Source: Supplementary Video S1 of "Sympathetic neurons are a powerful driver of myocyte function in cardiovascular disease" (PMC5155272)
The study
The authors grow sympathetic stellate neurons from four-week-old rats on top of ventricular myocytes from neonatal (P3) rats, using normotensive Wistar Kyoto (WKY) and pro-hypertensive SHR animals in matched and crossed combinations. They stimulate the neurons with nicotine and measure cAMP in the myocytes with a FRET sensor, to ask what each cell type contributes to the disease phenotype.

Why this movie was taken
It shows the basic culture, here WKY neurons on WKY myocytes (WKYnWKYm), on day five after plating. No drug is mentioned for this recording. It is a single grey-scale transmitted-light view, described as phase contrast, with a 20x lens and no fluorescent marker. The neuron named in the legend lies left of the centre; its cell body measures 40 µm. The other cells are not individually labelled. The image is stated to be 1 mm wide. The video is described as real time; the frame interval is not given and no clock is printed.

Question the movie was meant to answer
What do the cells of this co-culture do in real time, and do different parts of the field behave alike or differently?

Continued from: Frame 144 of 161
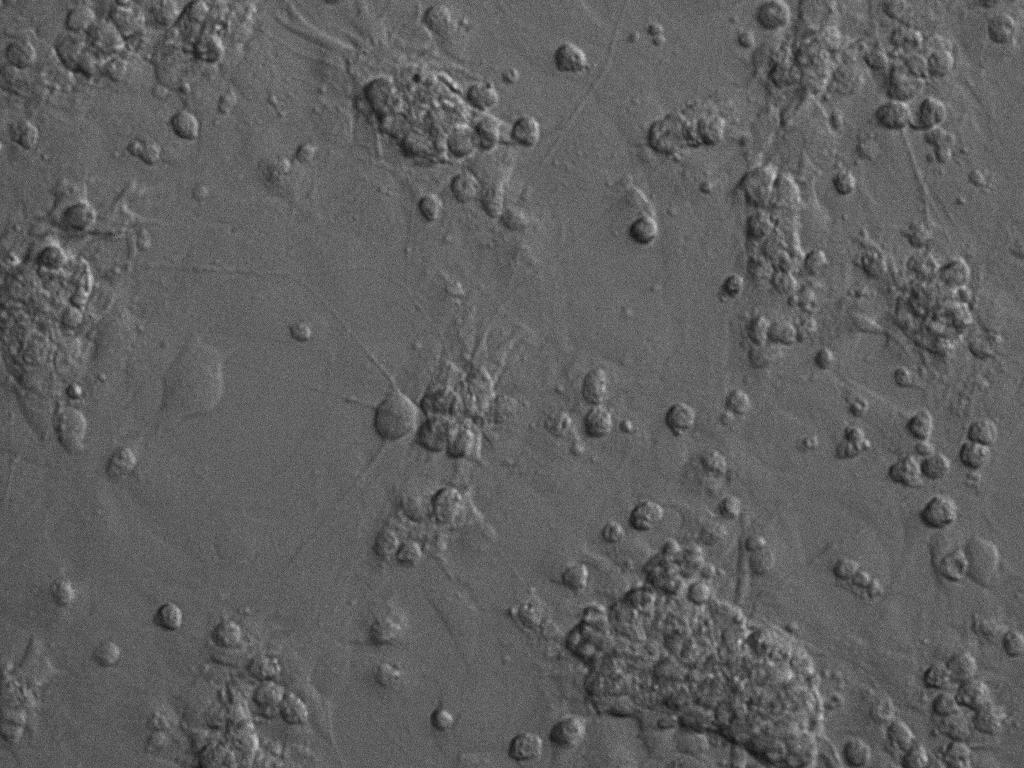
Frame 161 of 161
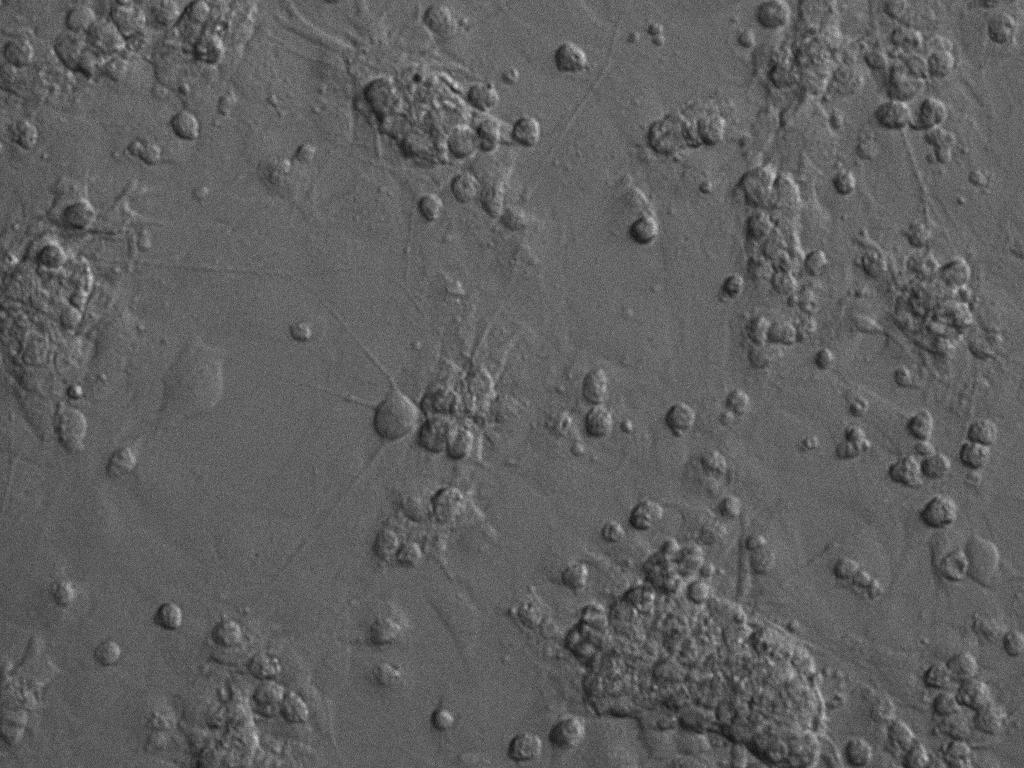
The myocytes are still beating from essentially the same resting shape at the end of the recording. The interval holds one beat, near frame 155, about 13 frames after the last, so the slightly slower pace continues. It begins at the upper right around frame 154, and reaches the upper aggregate and neuron's cluster by frame 155, with the left margin. The large lower aggregate squeezes at frame 156, followed by the lower left. By the current frame all have relaxed, and every movement is about as large as in the first beats. Gap junctions through the thin layer could carry this excitation; mechanical pulling between patches remains possible, and in other cultures it can synchronise myocytes without direct contact (reviewed in PMC9541716).

Behaviour therefore differs across the field in timing and extent rather than in rhythm. The upper aggregate's attached cells move by 6–7 µm, the left-margin cells by 4–5 µm, the flanks of the large lower aggregate by 2–4 µm each and the neuron's cluster by about 2 µm at each end, while most isolated round cells scarcely move.

The neuron's soma is tugged just under 2 µm and returns, and its neurites keep their course. They offer routes toward muscle, but spontaneous myocyte pacemaking is enough to explain this rhythm, and neural control remains untested here.

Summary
Ventricular myocytes contract when an action potential raises their calcium, and they relax as it is cleared. Sympathetic neurons can speed this through noradrenaline, β-receptors and cAMP. Here the muscle beat spontaneously or under unseen nervous drive.

All the large patches beat together 14 times, near frames 2, 13, 24, 39, 47, 59, 70, 81, 92, 104, 115, 129, 142 and 155. A twitch stayed above half its height for about two and a half frames and was over in about five, with full return to the same resting shape. The size of the movements did not fade.

The patches moved in sequence. The upper right led; the upper aggregate followed by half a frame, the upper left and the neuron's cluster by just under one, the left margin by just over one, the large lower aggregate by nearly two, and the lower left by more than two. The one exception was the late beat at frame 39, which began at the upper left. The neuron's soma was tugged 1.5–2 µm toward its cluster in each beat and returned; its neurites kept their course. Without a frame interval, beats per minute are unknown.

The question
Largely answered. The co-culture beats repeatedly and recovers fully, and the patches share one rhythm but differ in timing and extent. The upper aggregate's attached cells move 6–7 µm, the left-margin cells about 5 µm, the flanks of the large lower aggregate 2–4 µm each, and the neuron's cluster about 2 µm at each end; most isolated round cells barely move. A fixed order on nearly every beat favours excitation spreading through connected myocytes, probably by gap junctions in the thin layer, although mechanical pulling could contribute. The named neuron's surroundings never lead, so the beat does not start beside its soma. Its neurites could still influence rate or force elsewhere; nothing here tests that.

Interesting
1. Most beats come about 11 frames apart, but the gap of about 15 before frame 39 is followed by one of about 7, together two usual cycles. The late beat was late everywhere and started at the upper left, reaching the left margin about a frame earlier than usual relative to the upper right. This looks like an escape beat from a second pacemaker while the first kept time. In other neonatal cultures longer intervals also go with larger shifts of origin (PMC9541716). The changed order is fairly certain; the cause is a guess. The last three gaps, about 15, 12–13 and 13, came with the usual order, so the leading site itself slowed. Time-stamped voltage imaging over a wider field would test both.

2. The wave takes about a fifth of the beat cycle to cross some 0.9 mm. At the 150 mm/s of dense neonatal rat layers (PMC10920281) it would take about 6 ms, which would imply an impossibly fast beat. Slow links between patches, perhaps thin myocyte or fibroblast bridges, are likely; connexin 43 staining and gap-junction block would test this.

3. The named neuron's upper neurite bends and continues to the left-margin aggregate, roughly 300 µm in all. A finer fibre joins at the bend, so ownership is uncertain. It could supply muscle beyond its neighbouring cluster. Moderate confidence; test by dye-filling the neuron, staining tyrosine hydroxylase and synapsin, and stimulating it while imaging myocyte cAMP.

